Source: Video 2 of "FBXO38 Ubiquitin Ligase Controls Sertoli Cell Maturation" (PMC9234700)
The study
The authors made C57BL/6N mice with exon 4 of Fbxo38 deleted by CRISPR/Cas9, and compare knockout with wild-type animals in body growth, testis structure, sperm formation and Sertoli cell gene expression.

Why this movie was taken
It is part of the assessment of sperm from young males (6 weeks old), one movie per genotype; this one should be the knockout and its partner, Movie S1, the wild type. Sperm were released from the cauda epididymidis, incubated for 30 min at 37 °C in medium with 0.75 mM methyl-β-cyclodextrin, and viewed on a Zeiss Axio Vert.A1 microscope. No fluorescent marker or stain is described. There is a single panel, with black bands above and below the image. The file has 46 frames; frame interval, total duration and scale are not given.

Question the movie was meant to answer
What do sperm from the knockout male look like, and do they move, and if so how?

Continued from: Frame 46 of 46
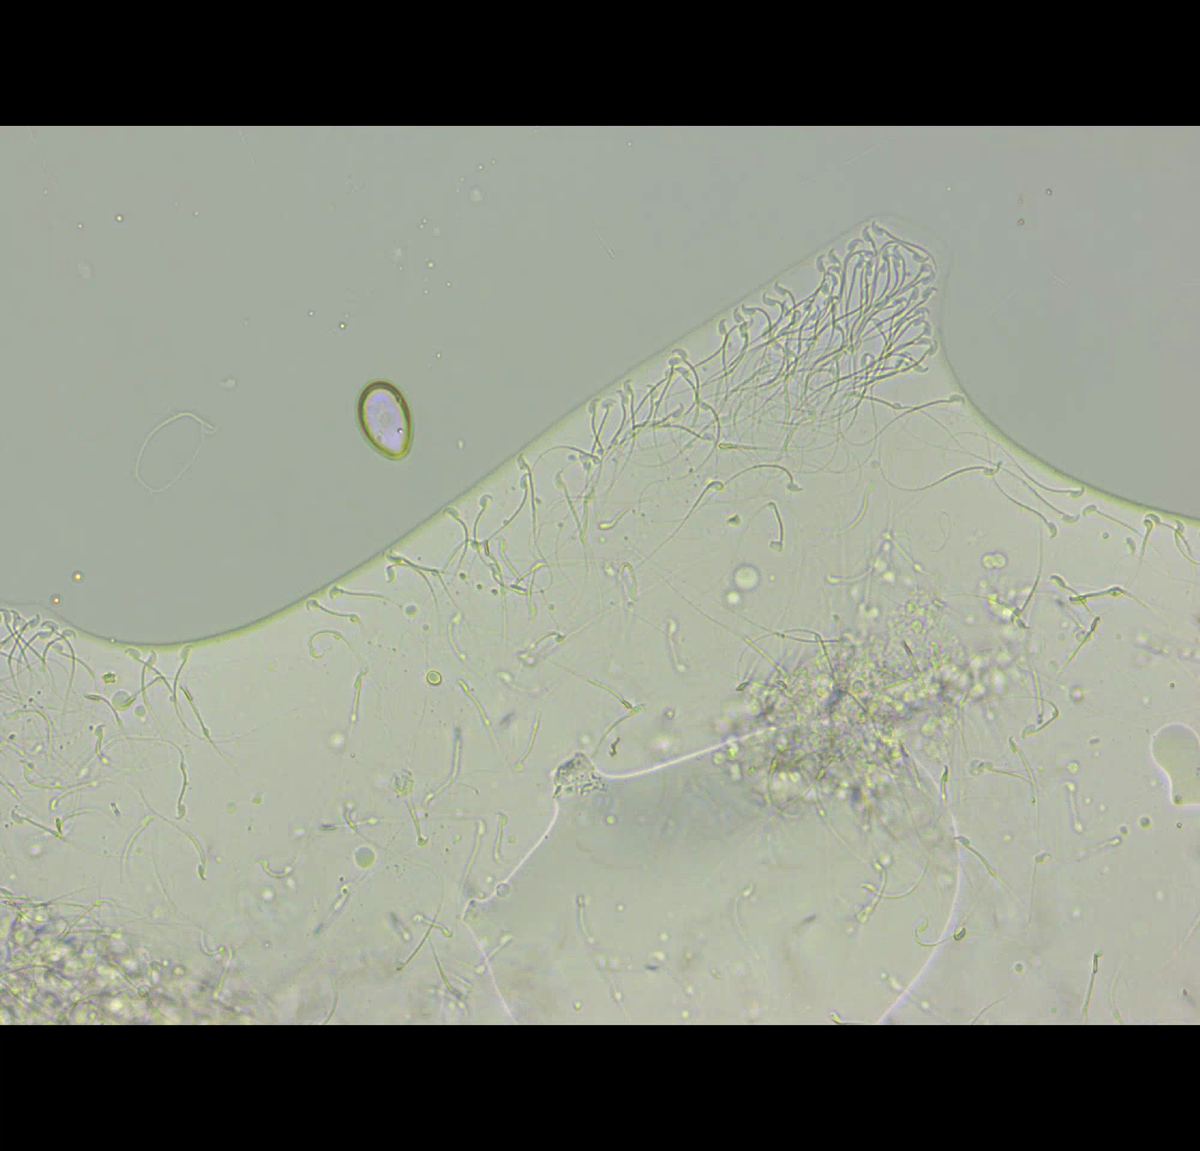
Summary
These cauda sperm are powered by flagellar dynein, and over the movie that power goes into turning, rolling and pushing as well as real, uneven travel. The file gives no frame interval, so times are frame numbers. Tails in the edge tuft keep almost no likeness from one frame to the next, so the beat may be undersampled and bend-to-bend sequences are only plausible. Beating was evident by frame 4, rolling by frame 9, and bending to both sides by frame 18.

Tracking cells across many frames shows progress. One sperm right of the clump passes a stationary neighbour and covers about four midpiece lengths between frames 7 and 36. The steering sperm above the clump turns back repeatedly, yet ends nearly two midpiece lengths farther along between frames 27 and 45. A sharply angled sperm leaves the clump at frames 21–24 and by frame 46 is about four midpiece lengths toward the fluid edge, its bend leading and never opening. Round bodies drift far less, in differing directions, while the clump and fluid boundary stay put. The hairpin beside the clump keeps its bend but slowly tips over; the broad arch stays nearly constant.

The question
The movie answers this partly. Many sperm have a hooked head and long flagellum, and many move: they bend both ways, roll, steer and sometimes progress. Others are crowded at the fluid edge, held at round bodies, or persistently bent. Production of recognisable, motile sperm is therefore clear, if this is the knockout, which rests on file number alone. The partner movie, presumably wild type, shows the same features: edge tufts beating from frame to frame, free swimmers, round bodies, tail swellings, and many bent or looped sperm. None of these can be called a mutant trait here. That field is more crowded, but one field per genotype cannot compare numbers, motile fraction, speed, hyperactivation or fertility.

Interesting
1. Sperm collect at the fluid boundary. At frames 16–18 a free sperm swims to the far flank and stays there to the end, a second lies beside it by frame 28, and another head slides along the stationary edge by about a midpiece length. Boundary- and corner-following is known for bull sperm in channels (PMC4876399). A retreating meniscus could still have made the original tuft. Confidence is good for the arrivals, moderate for the tuft. Tracking live and immobilised sperm in walled chambers would test it.

2. A bent sperm can swim bend first. In Odf4-mutant mice, hairpin sperm have an unmoving midpiece, a beating principal piece and a retained droplet, and go backward; in controls, bent tails are common in the caput and fewer in the distal epididymis (PMC9941515). Here the corner lies about a midpiece length behind the head. Incomplete epididymal maturation in a young male, osmotic swelling or handling could each cause it. I am confident of the persistent bend and the travel, not of the cause. Blinded counts in both genotypes, from caput and cauda, with varied osmolality, would separate these.

3. Some sperm carry a swelling about one midpiece length behind the head, which stays at that distance as one cell turns and pivots at it. A retained cytoplasmic droplet is likely; similar swellings occur in the partner movie. Membrane and annulus markers, with counts by age and genotype, would test it.

4. Contacts are often brief. Two, for a time three, sperm share one round body, and two of them leave. Mouse sperm attach reversibly to surfaces and each other (PMC4354980). The round bodies may be germ cells shed early from Sertoli cells, epididymal cells or cytoplasmic remnants; DNA, germ-cell and epithelial markers would identify them.

